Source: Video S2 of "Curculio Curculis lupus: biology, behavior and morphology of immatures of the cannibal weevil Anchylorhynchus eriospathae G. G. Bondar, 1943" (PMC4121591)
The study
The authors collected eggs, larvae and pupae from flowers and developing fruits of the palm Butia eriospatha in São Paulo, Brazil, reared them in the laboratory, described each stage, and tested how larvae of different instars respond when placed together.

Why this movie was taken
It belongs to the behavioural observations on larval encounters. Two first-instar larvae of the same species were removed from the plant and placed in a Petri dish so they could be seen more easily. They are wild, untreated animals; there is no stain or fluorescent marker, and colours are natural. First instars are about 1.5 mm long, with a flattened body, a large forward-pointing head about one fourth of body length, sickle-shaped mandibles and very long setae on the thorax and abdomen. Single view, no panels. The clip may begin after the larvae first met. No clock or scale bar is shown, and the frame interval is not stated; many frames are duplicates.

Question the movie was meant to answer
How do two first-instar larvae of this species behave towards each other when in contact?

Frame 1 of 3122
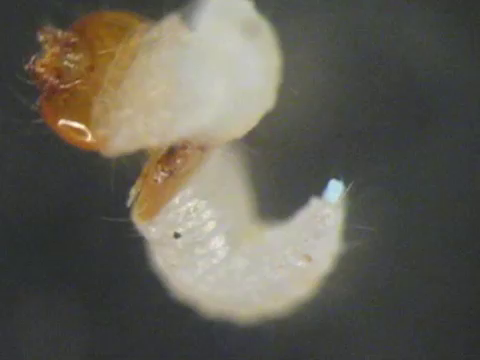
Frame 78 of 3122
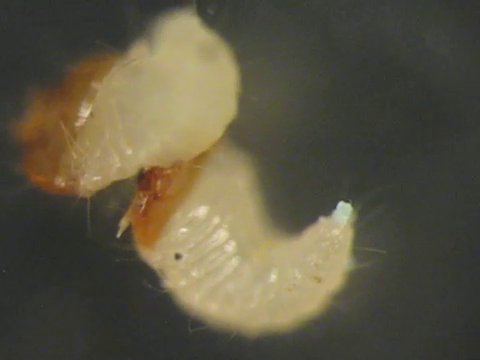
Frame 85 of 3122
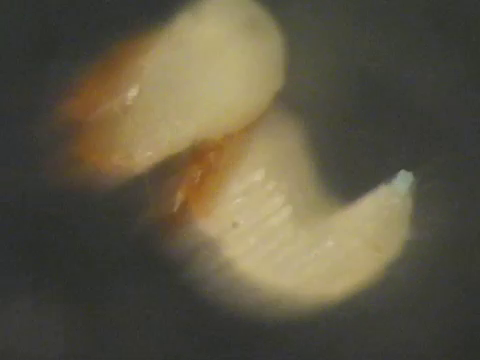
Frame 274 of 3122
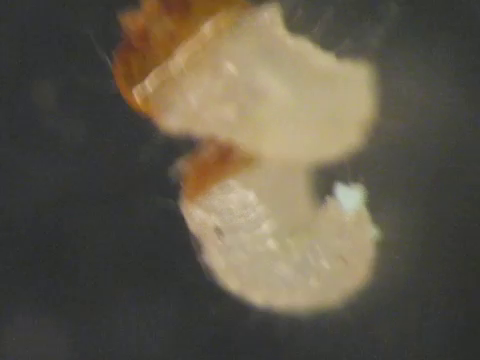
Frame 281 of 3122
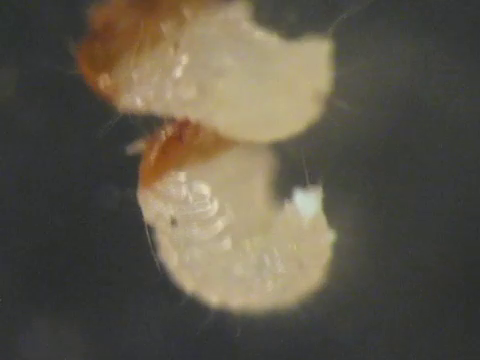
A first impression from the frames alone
The biter carries a one-sided, two-lobed dark mark that could be a healed bite. Frames: a black speck stays fixed on the biter's skin and looks two-lobed when sharp (179, 268, 713). When the trunk lies flat and both margins show (1781, 1870, 2849, 3116), only one margin carries it. Known: insect wounds darken by melanisation, and spiracles are normally paired. Inference: the mark lies about where this larva now bites its neighbour, and an earlier note described an apparently fork-tipped mandible, which might leave a double puncture. The biter may have survived an earlier fight, so such bites would not always kill. Stuck dirt remains the main alternative.

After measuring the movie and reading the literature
Dark speck on biting larva, cause unproven
The attacking weevil larva carries a tiny fixed black speck on one side of its thorax, but other larvae carry dark specks in other places, and the video cannot tell a healed bite from stuck dirt.

The tests that would settle this cannot be run: washing the larva, seeing its whole other flank, rearing larvae alone, or watching a bite heal. The cause of the mark is therefore untested, and everything below concerns one larva.

First-instar palm weevil larvae fight on contact. The first reader asked whether a dark mark on the biter is a healed bite, meaning that some bitten larvae survive.

The mark exists. It sat at one skin site in all 225 frames where it was detected and checked by eye, out of 521 decoded. It is brown-black, about 7 x 6 pixels, or roughly 30 x 25 um with Fig 6 as a ruler. It lies about 17% of the way down the trunk. No twin shows at that level on the other margin in the 4 of 6 flat frames with usable focus. Fig 6 draws no dark thoracic spot, so a spiracle is unlikely.

The double-puncture idea went badly. Dark centres numbered one, two or three in 28, 46 and 24 of 98 frames, about 2.75 pixels apart. A plain disc would seldom do this (9 of 300 simulations), so the outline is irregular; but the other larva's round spot also scored two, so the count is fragile. The drawn mandible teeth are 31-38 um apart. Dots at that spacing were resolved in 300 of 300 simulations, and the speck does not look like that. A single-tooth or contracted wound remains possible.

Marks are not confined to a bite target. Both larvae here have other dark or brown marks, and so does a first instar being eaten in Video S3. Foreign matter clings: a cyan blob moves from biter to opponent between frames 811 and 817. Yet the speck never moved in the same struggle, which counts against dirt.

I lean narrowly to stuck debris (about 47%) over a melanised wound of any cause (about 43%), with a conspecific bite about 15% within the latter and the further story of survival and later attack about 13%. 'Artefact' here means probable contamination, not demonstrated contamination, and not a camera fault.

The paper prints the speck in Fig 9C without comment, and I found no text on scars or survivors. Dark marks as records of injury are well known: 31% of wild flies were wounded, and silkworms mark one another. What would be new is a surviving bitten killer weevil, and that is not shown.

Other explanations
1. Melanised wound of any cause, about 43%. For: brown-black, firmly fixed, one-sided; insect wounds darken and stay dark through a stage. Against: no visible scar or halo; no before/after.
1a. Within it, a healed first-instar bite, about 15% overall. For: they attack on contact and mandibles have two teeth. Against: drawn tooth tips are about 31-38 um apart, or 7.4-9 px. Simulated dot pairs at 7.4 and 9 px were each resolved in 300 of 300 at 7.7 and 9.4 px, yet the speck's centres are 2.75 px (about 11-13 um) apart. Two uncontracted punctures at full tooth spacing are therefore not supported; contraction, oblique view or a single-tooth wound remain. 'Bite site' agrees only as front part of trunk. Timing: the stage lasts 3-3.5 days; amphipod plugs were dark-black by about 24 h (different animal and injury), so possible.
2. Spiracle, seta base or pigment, about 7%. Against: no dark thoracic spot in Fig 6, no serial repeat.
3. Camera, compression or focus artefact, under 2%: persists across focus changes and is in a separate still.
Dissection injury or dirt cannot be separated from the two leading readings.

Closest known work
Nearest opened: PMC11296199 (read in part): 31% of wild Drosophila melanogaster had wounds, scored largely as melanised spots; it cites Pasteur 1870 on silkworm marks from abrasion by conspecifics. Same: dark cuticle marks read as past injury, including injury by conspecifics. Differs: adult flies, large sample.
PMC5719348 (read in part): wounds darken in most arthropods tested; experimental injury.
PMC6163536 (read in part): mealworm cannibalism and dark stains, but stains from bacterial disease.
PMC4121591 (source, opened): the fights, not scars.
Left as new: only the possibility that a bitten first-instar killer weevil survives to attack, which is untested. Eight searches found no such paper, within open-access titles and abstracts.

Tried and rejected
Automatic spot detection after frame 940: 13 of 106 hits were false and removed by eye. Frames 1783 and 1867 as evidence of a clean right side: rejected, right edge out of focus, and in 1867 the left speck was missed. Right-side hits at 0.49-0.58 and 0.04-0.07 of trunk length: not twins, at other body levels, probably edge shadow and head rim (inference). Lobe count as proof of a double puncture: rejected, it varies 1-3 and a round spot also scored two; the simulation omits video compression and sharpening, and could not resolve pairs of 2.75 px reliably (two centres in 45 of 300). Hole showing the dish: colour differs. S3 spots as healed wounds: rejected, larva being eaten.

